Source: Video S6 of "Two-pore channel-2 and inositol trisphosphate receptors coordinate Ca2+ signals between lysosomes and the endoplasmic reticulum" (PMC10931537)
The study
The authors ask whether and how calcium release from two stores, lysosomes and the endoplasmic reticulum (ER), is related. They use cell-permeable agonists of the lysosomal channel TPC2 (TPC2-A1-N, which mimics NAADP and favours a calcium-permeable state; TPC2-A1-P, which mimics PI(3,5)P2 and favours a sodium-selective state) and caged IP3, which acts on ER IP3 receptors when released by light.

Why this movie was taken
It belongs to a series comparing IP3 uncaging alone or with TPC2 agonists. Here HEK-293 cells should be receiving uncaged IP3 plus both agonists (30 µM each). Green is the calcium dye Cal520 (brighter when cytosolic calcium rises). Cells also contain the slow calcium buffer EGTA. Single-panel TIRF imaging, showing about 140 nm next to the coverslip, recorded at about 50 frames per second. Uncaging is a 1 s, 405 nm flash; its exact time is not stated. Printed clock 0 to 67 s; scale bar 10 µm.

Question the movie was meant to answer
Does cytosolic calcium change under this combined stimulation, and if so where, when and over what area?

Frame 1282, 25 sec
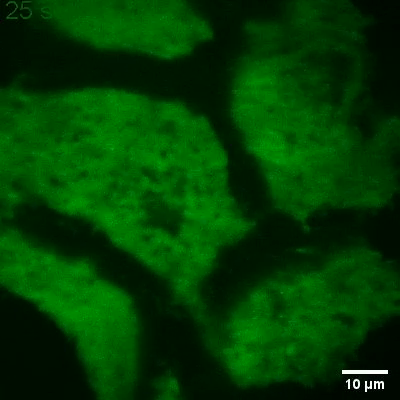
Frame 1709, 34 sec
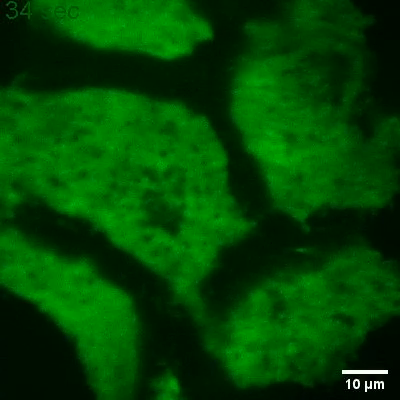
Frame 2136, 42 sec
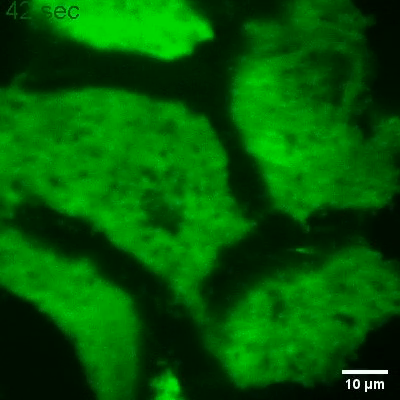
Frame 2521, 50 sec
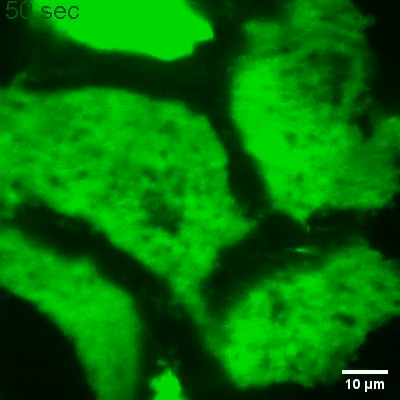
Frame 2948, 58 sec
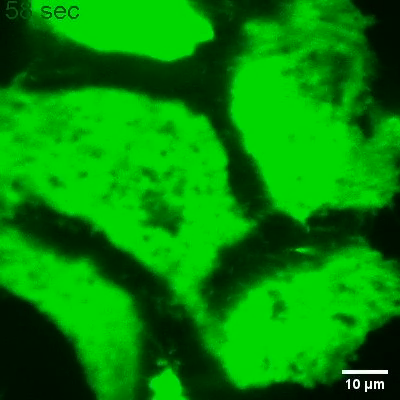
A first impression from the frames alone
Delayed, accelerating, wave-free calcium rise about 20 s after puffs begin, with no recovery by the end. Seen: Cal520 starts a diffuse climb near 22-30 s, steepens through about 50 s, and has not recovered by 67 s wherever the display is unsaturated. No front crosses any cell. Known: global IP3 signals in HEK-293 cells normally peak within seconds of stimulation, and EGTA should damp them. Inference: a second, slower process follows the puffs. It could be agonist-held TPC2 leak, diffuse ER release, entry across the plasma membrane, slowed pumping, or EGTA becoming loaded so that free calcium climbs without any increase in flux. None of the five companion recordings shows a comparable rise, but four end near 31 s and treatments cannot be assigned.

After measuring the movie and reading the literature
Slow cell-wide calcium climb after brief local flickers
In this one movie all six visible cells, after about 20 seconds that include brief local calcium flickers, slowly fill with calcium at different times without a sharp travelling front, and are still filling when it ends; the authors already report this as the cell-wide response to the triple stimulus.

What could not be tested comes first. There is no second triple-stimulus movie, no N+P recording beyond 32 s and no zero-calcium, TPC2-null or flash-only TIRF control. The cause of the rise is therefore inferred.

The rise itself is real in 6 of 6 visible cells. After a plateau the small lower and upper cells brighten first (1.2-fold at about 27 s) and the large central cell last (about 38 s). Empty corners barely change, texture and position are fixed, and neighbours differ by ten seconds, so imaging artefacts are excluded. Clipping reaches 69% of cell pixels by the end, but unclipped pixels still climb at 64 s. 'No recovery' holds only for the filmed minute.

'Wave-free' needs narrowing. I saw no sharp front, yet onset lags with distance in 2 of 5 measurable cells (correlation 0.83), most slowly in the lower-left cell.

The idea of a second process is partly supported. For it: 2 of 6 cells rise first with few or no resolved puffs, and early puff number correlates with later onset in five cells. Against it: puffs clearly fade in only the central cell, the fading vanishes at the lowest threshold, and small injected puffs are recovered only about 60% of the time. Larger ones are recovered 16 of 16.

Two of the first reader's statements are corrected. Treatments can be assigned from published panels. One of five companions, N+P without uncaging, has one cell starting a cell-wide rise from a hot spot at 28-29 s, just before the file ends. Only one companion, N+IP3, is long enough for comparison; it rises about 6% and falls.

The paper reports the event: global signals 'at extended time points', a saturated 87-90 s panel and 100% globalisation with the triple stimulus. I did not find the time course, onset spread or puff rate during the climb. Figure 4F has no N+P-only column, although N+P alone gives slow global signals in HEK cells without external calcium. Whether IP3 creates or merely advances this rise is therefore open.

The likeliest source is largely ER release driven by the agonist pair. Diffuse release outlasting puffs is already known in these cells for IP3 alone, EGTA included. Calcium entry is open because the buffer contains calcium, and the channel is uncertain because TPC2-A1-N can act without TPCs in other cells.

Overall: an event already in the source paper, with modest unreported timing detail from one field.

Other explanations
1. Calcium entry (store-operated or drug-gated): about 15% as main source. For: calcium in the buffer, early crossing at some cell edges. Against: the N+P global signal occurs with external calcium removed. Untested here.

2. EGTA loading with steady flux, as sole cause: about 10%. For: delay then acceleration. Against: early puff number correlates positively with later onset (5 cells, rho 0.8 to 0.9), opposite to a buffer filled by puffs. Weak: five cells, unequal loading possible.

3. Summed puffs, including small undetected ones: about 10%. Against: 2 of 6 cells rise first with few or no resolved puffs. For: small-puff detection is only about 60% and low-threshold counts do not fall.

4. Cell damage or slowed pumping: about 5%. Outlines are stable, but recovery is not filmed.

5. Imaging artefact: below 2%.

Overlapping question, which channel: TPC2-A1-N may act on the ER without TPCs (about 35% that it contributes). PMC12446622 finds TPC- and IP3-receptor-independent, thapsigargin-sensitive rises in other cell types. The source argues on-target with tetrandrine and earlier knockouts.

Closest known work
Nearest: PMC10931537 (source, opened): same movie, same event, scored; the kinetics above are not described.

PMC7253181 (eLife 2020, passages opened): HEK-293, Cal520, TIRF, caged i-IP3. Puffs stop before the peak while diffuse release sustains the global signal, also with EGTA; in small slow responses puffs persist through the rise. Differs: no TPC2 agonists; example peaks within about 5 s.

PMC9346130 (passages opened): N+P globalises calcium in several cell types; HEK TIRF to 30 s; no triple combination.

PMC12446622 (passages opened): TPC2-A1-N raises calcium without TPCs in MEF, HeLa and J774, mainly from the ER; no TIRF or uncaging.

Left as new: only the timing detail in one field of six cells.

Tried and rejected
Lamp, gain or focus drift: rejected.
Late plateau as biology: mostly clipping.
Relative-brightness puff detector: biased by rising baseline, replaced.
General puff decline during the climb: rejected as a claim for all cells; clear in 1 of 6, and threshold-dependent there.
Strictly uniform rise: not upheld; graded lag in 2 of 5 cells.
'None of the five companions rises' and 'treatments cannot be assigned': both corrected.
Early puff number versus rate of rise: no relation shown (rho -0.5 and -0.3).
Two of the four rank tests with the relative-amplitude count give p above 0.05 and one 0.054 vs 0.037; not treated as proof.
Limit: only every sixth frame (about 119 ms) was available, so shorter events can be missed altogether.

